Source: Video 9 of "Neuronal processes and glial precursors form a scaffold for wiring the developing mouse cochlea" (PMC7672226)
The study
The authors film spiral ganglion neurons (SGNs) in cultured cochlear explants from mouse embryos as these cells extend peripheral processes from the ganglion toward the organ of Corti, and examine how the processes grow in different places and among different neighbouring cells.

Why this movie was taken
It is one of several two-colour movies showing SGN processes together with glial precursors, here at the wavefront (the most distal part of outgrowth). The explant is from a Neurog1CreERT2;Ai14;PLP-GFP embryo, about E14-E14.5, with no experimental perturbation. Red is tdTomato in a sparse, random subset of SGNs, so unlabelled processes may also be present; green is PLP-GFP in glial precursors. Single panel after a title card; confocal, 60x oil lens. The clock is in hh:mm and ends at 02:50; the methods give 7-14 min between images. The scale bar is unlabelled; the matching figure uses 10 µm.

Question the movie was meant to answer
How do an SGN process and nearby glial precursors behave over time, and is there any relation between their movements?

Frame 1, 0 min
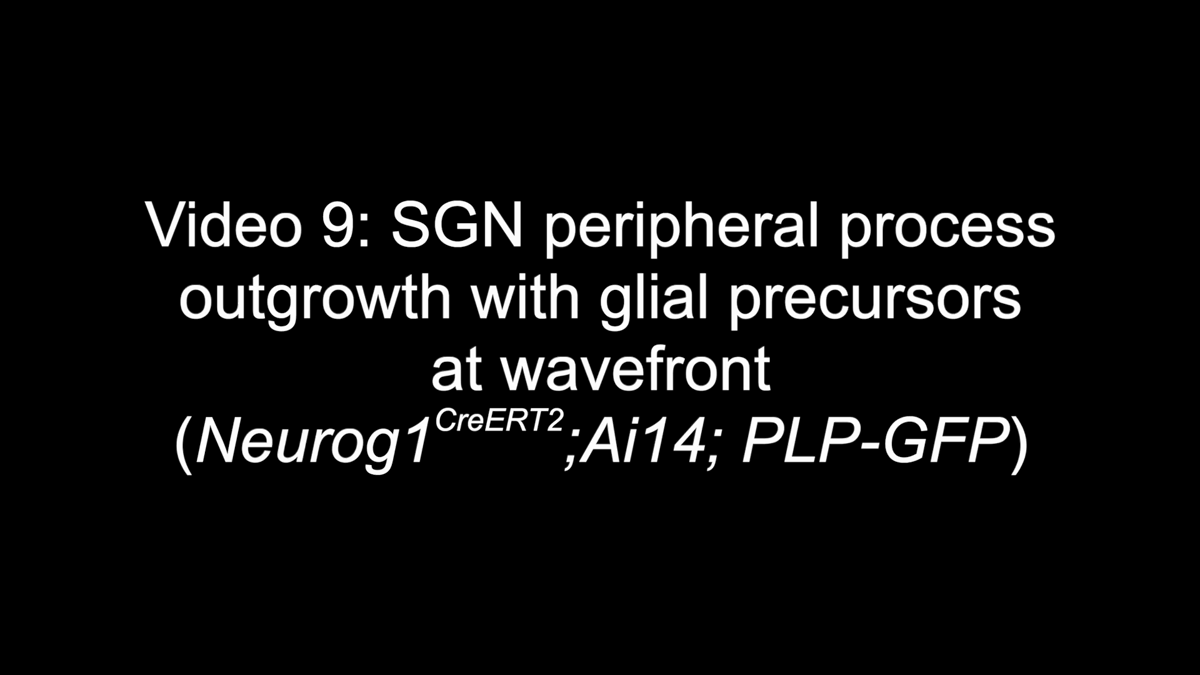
Spiral ganglion neurons are the bipolar afferents of the cochlea: each sends a central process to the brainstem and a peripheral process through the surrounding mesenchyme toward the organ of Corti, where it will contact hair cells. Around E14 many peripheral processes are still travelling. In growing neurites generally, actin-driven protrusion at the growth cone probes the surroundings, adhesion converts some probes into advance, and microtubules consolidate the shaft behind. Glial precursors, derived from neural crest, migrate in the same territory and later become Schwann cells and satellite glia.

Here tdTomato, switched on by Neurog1-driven recombination, marks only a few neurons, so single processes can be followed, while PLP-GFP marks the glial precursors. A glial cell that seems to be alone may therefore lie on an unlabelled neurite. At the wavefront, where outgrowth is most distal, the question is whether glia precede the process and offer it a substrate, follow it as their own track, or move independently. Contact alone would not settle this; the order and direction of movements could.

This opening frame is a title card naming the genotype and location. It shows no cells, so the starting state of process and glia cannot yet be judged.

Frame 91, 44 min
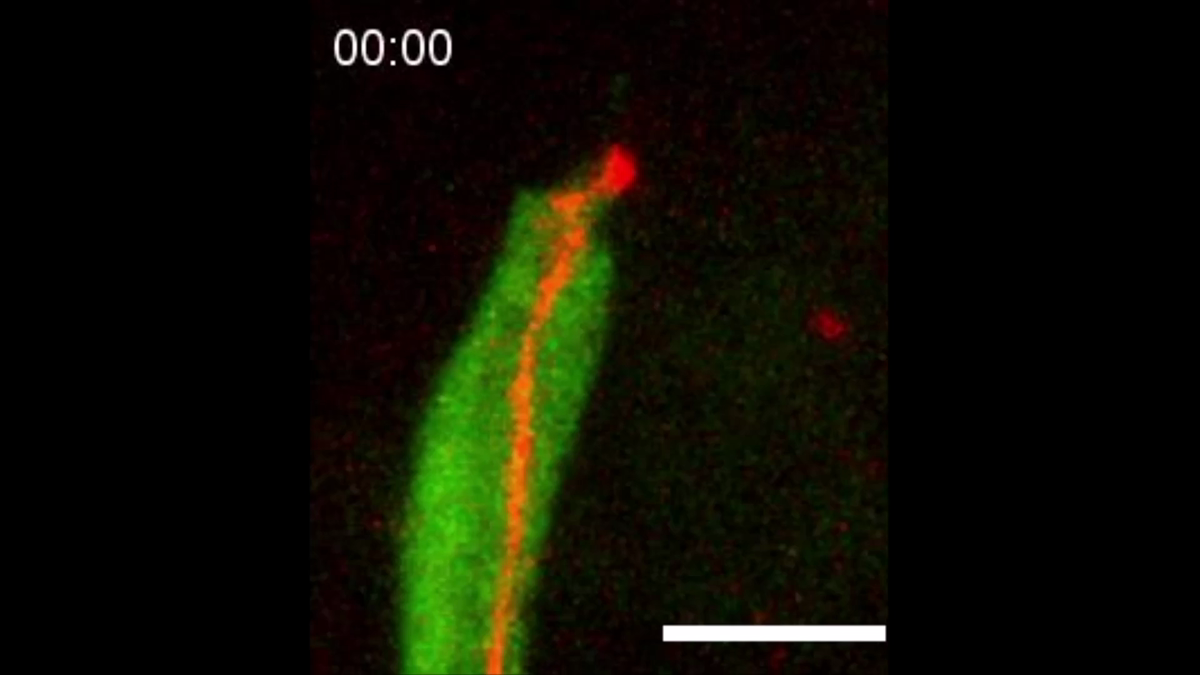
The recording starts here (its clock reads 00:00), so this frame gives the starting arrangement rather than a change. One tdTomato-labelled SGN process runs lengthwise along a PLP-GFP sheath that has two lobes, a brighter band on one side of the shaft and a slightly dimmer one on the other. These could be two glial precursors flanking the neurite or one cell wrapped around it. Process and glia share an axis, as expected if the neurite uses the glial surface as an adhesive track, but also if glia have aligned themselves on this neurite or on unlabelled ones beside it. The overlap of signals fits close apposition without proving membrane contact.

The neurite's compact, bulbous tip leads the thick glial front by about 2-3 µm if the bar is 10 µm, but a dim PLP-GFP shelf already runs beside it to within about 1 µm of its end. A fainter wisp of PLP-GFP lies another 2-3 µm ahead and may be a thin glial protrusion exploring further. The neurite therefore has only a small lead, perhaps none. The rounded tip could be advancing, pausing or retracting; the order in which wisp, tip and glial body next move will be informative.

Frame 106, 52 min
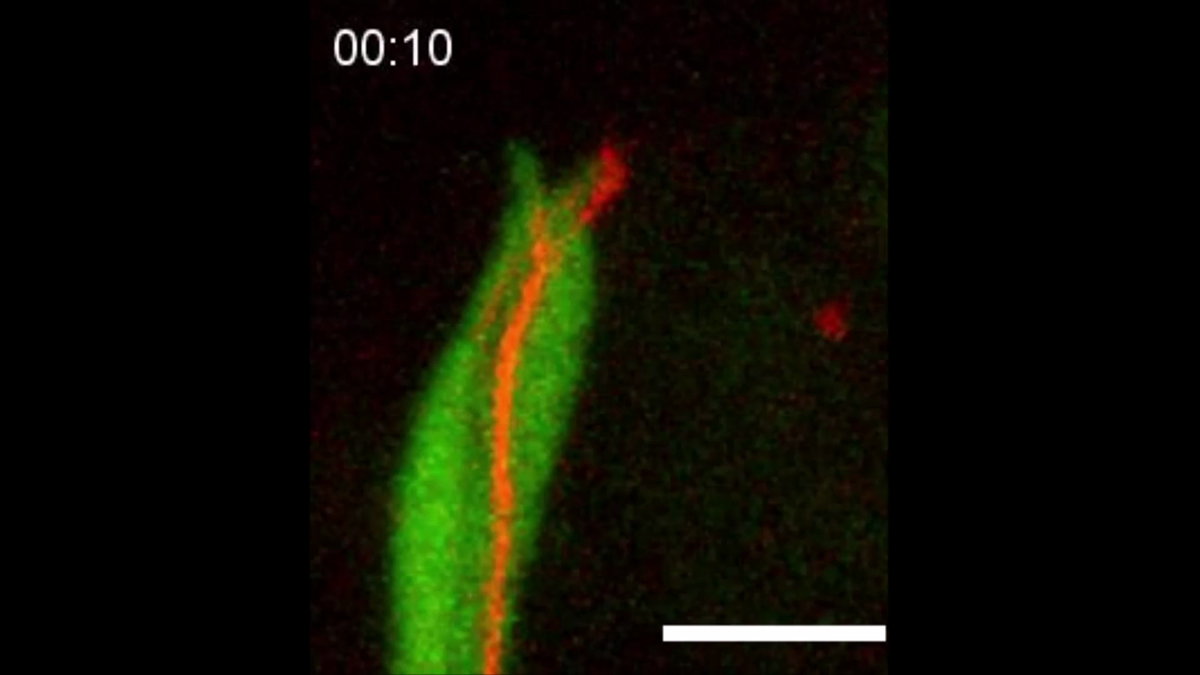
Over these 10 minutes by the movie clock, the SGN process reshapes its growing end without gaining ground, while the glial precursor pushes forward. The compact tip loosens into a longer, dimmer, ragged shape whose leading edge stays about level with before. Only faint strands now join it to the bright shaft, and another fine tdTomato strand angles back over the glial flank. This looks like a growth cone exploring by actin-based protrusion, probably with little consolidated shaft at its front, although thinning before retraction or a shift in focus could look similar.

The glial front has become forked. One new PLP-GFP finger extends about 2 µm (if the bar is 10 µm), on the side away from the neuronal tip, and reaches nearly level with it; a fainter arm borders the tip itself. The glial precursor can therefore extend where no labelled neurite lies ahead, though an unlabelled one could be there. The earlier faint wisp is no longer visible, so it gives no evidence of a stable glial lead.

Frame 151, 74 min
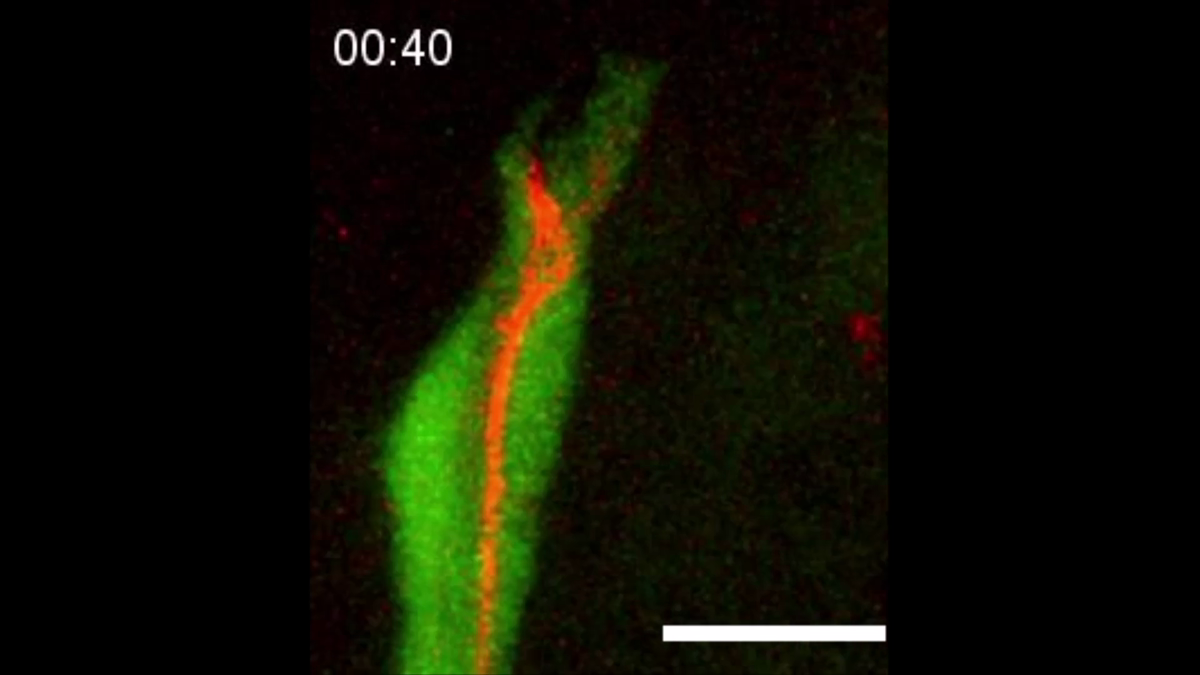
The glial precursor takes the lead over this half hour, while the SGN process thins its forward probe and rebuilds its growth cone along another route. The glial arm beside the old neuronal tip extends about 5 µm (if the bar is 10 µm), mostly in the first 20 minutes, then broadens and dims like a thin lamella. The thick glial region behind does not follow, so this is leading-edge protrusion without clear migration of the whole cell.

The neuronal tip first thins to a streak along that arm, then becomes almost undetectable by 00:30, by retraction, thinning or loss of focus. By 00:40 a faint tdTomato strand is again visible in the base of the arm, so the neurite has not given up this route. A small knob also appears near the base of the other glial finger and by 00:40 has become a bright, splayed growth cone pointing into it. Probably actin-based probing now favours this branch, with cytoplasm filling it.

The neurite's furthest reach has slipped back by up to about 1 µm, and glia now lead by roughly 4-5 µm. The neurite was beside this arm before it lengthened, though, so guidance by glia is not yet shown.

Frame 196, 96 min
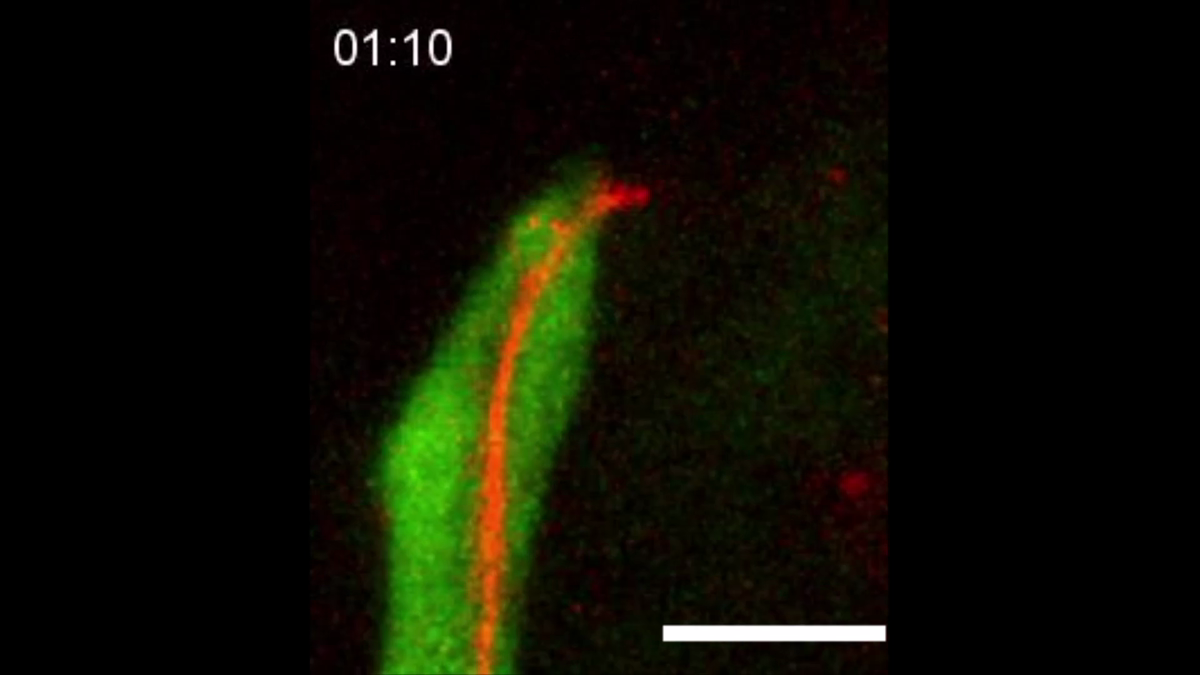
The SGN process reverses its branch choice, reaches along and past the glial arm, then loses that reach after the arm has collapsed. By 00:50 a bright tdTomato tip sits about 2 µm beyond the PLP-GFP edge (if the bar is 10 µm), joined to the shaft by a faint strand, while the splayed growth cone by the other finger shrinks. The arm is already drawing back by then, by about 1 µm.

By 01:00 most of the glial arm has gone, leaving a thin remnant. The distal tdTomato is broken up but still bright, holding the same forward position 3-4 µm past the remaining glia, with a second tip several micrometres behind. By 01:10 those distal pieces have vanished, and the remaining tip turns sideways about 2 µm past a blunt glial front. The fork has filled in, probably as glial cytoplasm drew back.

Here the glial arm preceded the neurite's reach, and its collapse preceded the loss of the distal neurite by about one interval. The neurite can therefore hold briefly on something other than labelled glia, perhaps matrix or unlabelled processes. The order fits glial support through adhesion, but a shared loss of anchorage or chance retraction of a thin probe could also explain it.

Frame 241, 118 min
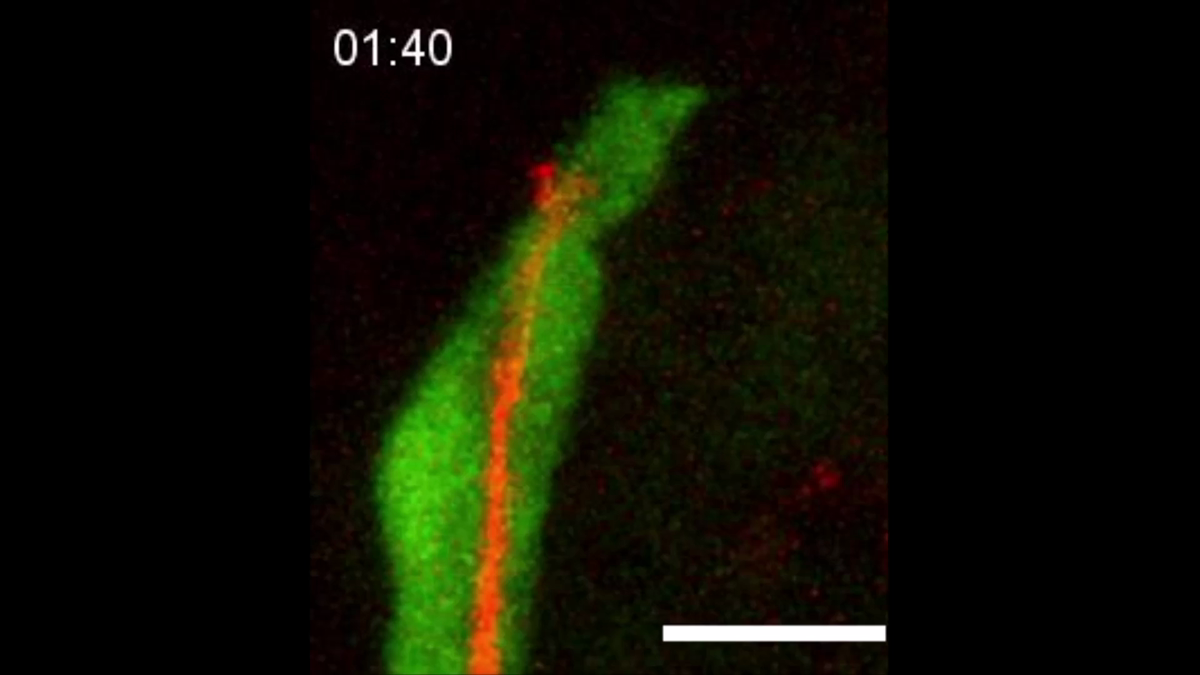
The glial precursor re-extends past the neurite, while the SGN growth cone keeps probing sideways without advancing. By 01:20 the sideways tip has withdrawn and a blunt, bright growth cone sits at the opposite flank of the glial front. Meanwhile a PLP-GFP lobe pushes forward on the side the neurite has just left. By 01:40 the lobe is a broad, flat-ended arm about 6 µm beyond the tdTomato tip (if the bar is 10 µm), continuous with the dimmer glial band, whose thick, bright part has not followed.

Glial extension therefore does not need the labelled neurite to lead or push it, and the two need not move together, which weakens constant mutual pulling as an explanation.

At 01:30 the growth cone splays and sends a faint strand into the base of the new arm, so glia come first here too. By 01:40 that strand has shrunk to a diffuse patch, a small knob stays on the flank and the distal shaft has dimmed, probably from thinning or a focus shift. Glial surface ahead may permit growth, but so far it has not been enough to sustain it.

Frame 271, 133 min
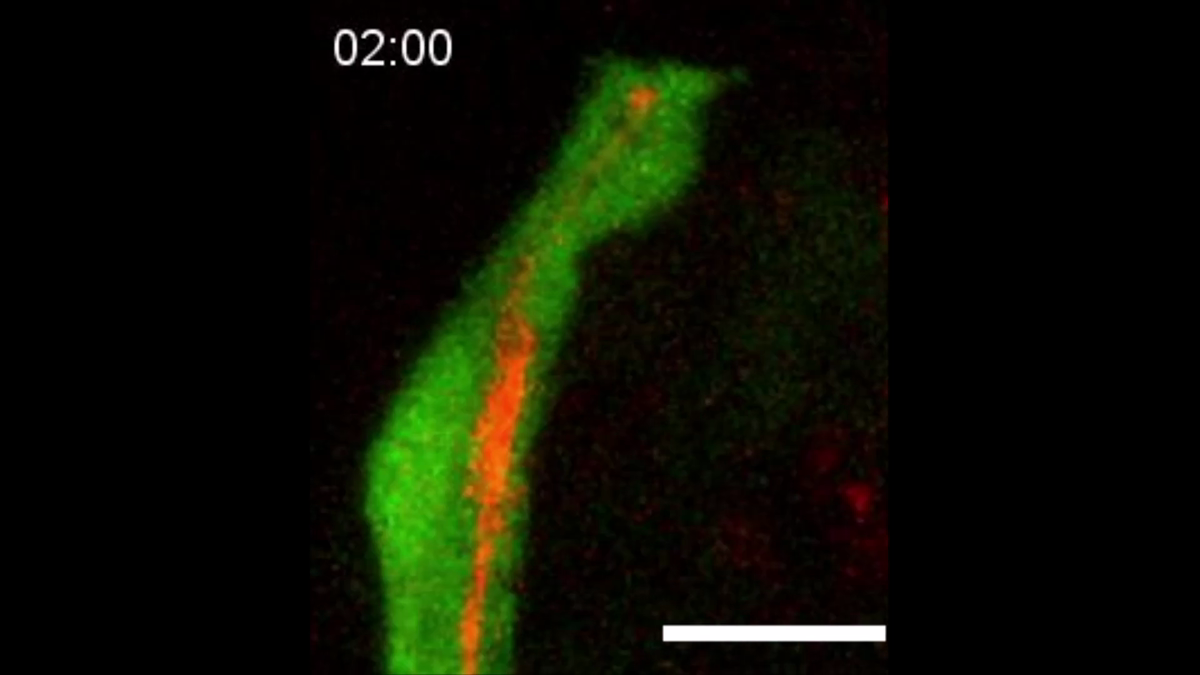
The SGN process now enters the glial arm that formed ahead of it, and a glial cell body probably begins to move up behind. By 01:50 the knob at the flank is gone, and a thin, patchy tdTomato strand runs almost to the arm's end, about 5 µm further (if the bar is 10 µm). By 02:00 it has gained little more ground but ends in a bright knob about 1 µm behind the PLP-GFP edge, so a fast probe probably pauses and rebuilds a growth cone.

The glial edge advances only 1-2 µm, but the arm fills into a broad head, about 40% larger in area. At the same time the bright oval part of the dimmer glial band, just behind a notch at 01:50, squeezes into the neck by 02:00. This looks like a soma following its leading process, although cytoplasm flowing forward within one cell would look similar without a nuclear marker.

The order supports the arm as a permissive track for the neurite, although both cells could be following a shared cue or an unlabelled neurite. The neurite entered before the bulky glial part moved.

About 15 µm back, the shaft swells by 02:00 while staying thin on either side, perhaps from cytoplasm moving along it or a second labelled growth cone. The slender link to the tip means the advance is not yet consolidated.

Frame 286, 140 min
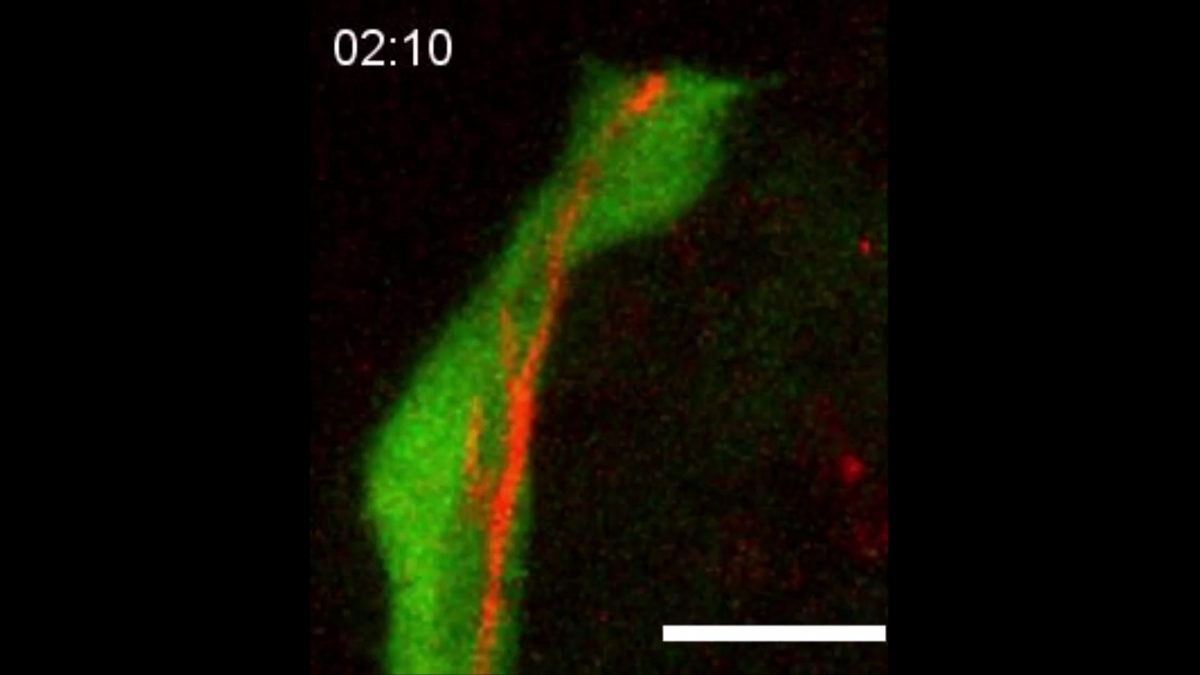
The bulky part of the leading glial precursor finishes moving into the head, and the SGN process consolidates its advance alongside it. A bright PLP-GFP oval that straddled the neck now lies wholly in the head, about 9 µm ahead of its place 20 minutes earlier (if the bar is 10 µm). PLP-GFP on the concave side of the shaft falls by about 80% where that band used to lie, while the brighter band on the other side stays. This probably is a glial soma translocating after its leading process, and suggests two precursors flanking the neurite, though cytoplasm flow in one cell remains possible. The neck narrows because this band has left, and the front spreads sideways by about 1 µm.

The slender neurite link is now a continuous, brighter tdTomato shaft, while the tip lengthens and gains only about 1 µm, nearly reaching the PLP-GFP edge. The swelling behind narrows as the distal shaft fills, which favours forward movement of cytoplasm and membrane, probably with microtubules stabilising the shaft. The shaft now borders the glia mainly because the glial band beside it has gone; it shifts by only about 0.5-1.5 µm itself, so tension is not needed to explain its new place.

Two fine tdTomato strands, each 3-4 µm long, lie beside the former swelling and point forward. They could be side branches, remnants of spread membrane or a second labelled neurite.

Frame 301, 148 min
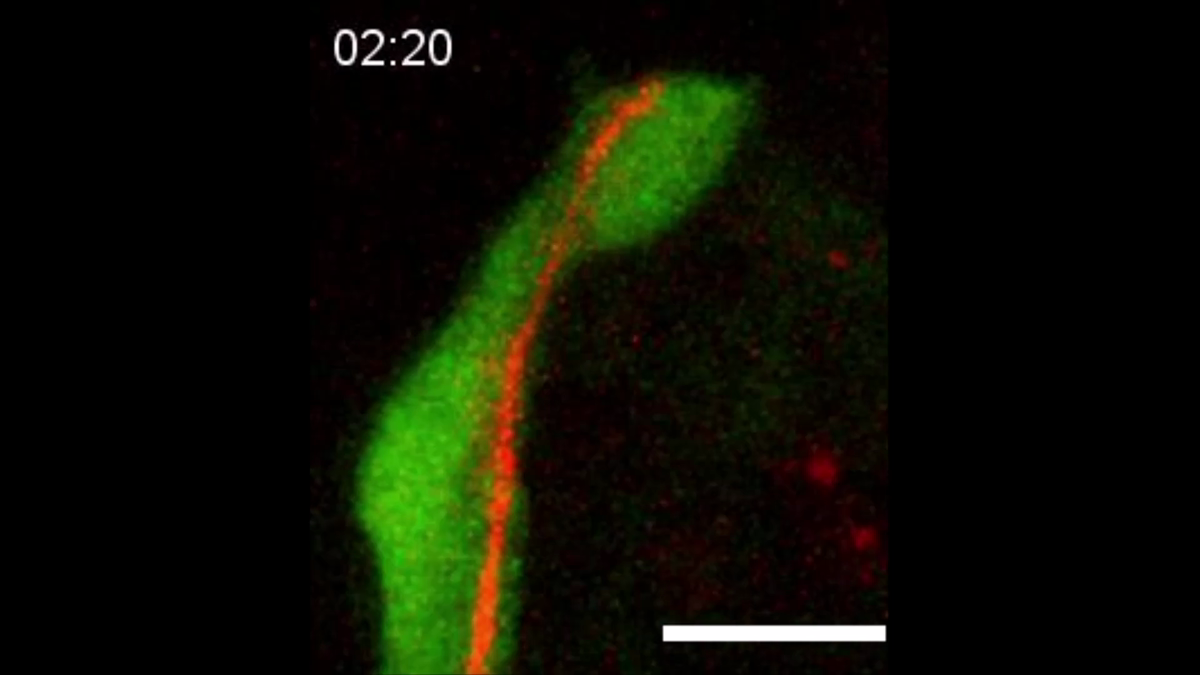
The SGN process holds its forward position while tidying itself into a single shaft. The tip has gained almost nothing, but bright tdTomato now runs back from it for about 5 µm (if the bar is 10 µm) in place of a compact knob, so the growth cone is probably pausing while cytoplasm fills the shaft behind it. The stretch through the glial neck is still thinner, so consolidation is uneven.

Both side strands have lost their outlines, leaving a faint haze beside the shaft. Loss within 10 minutes suggests transient protrusions that retracted, and weakens the idea of a second labelled neurite, although a focus shift could contribute.

The leading glial precursor also stops: its bright oval body stays where it was and its front rounds up, losing one pointed corner, keeping the other only as a faint spike, and drawing back by about 0.5 µm. PLP-GFP continues to fade along the vacated side of the shaft, as a trailing process would if it thinned after the body had moved. The neurite comes level with the glial edge mainly because the glia paused. Unlike after the collapse at 01:00, the tip does not withdraw, but this glial retraction is far smaller, so it hardly tests whether the neurite can now hold without glial support.

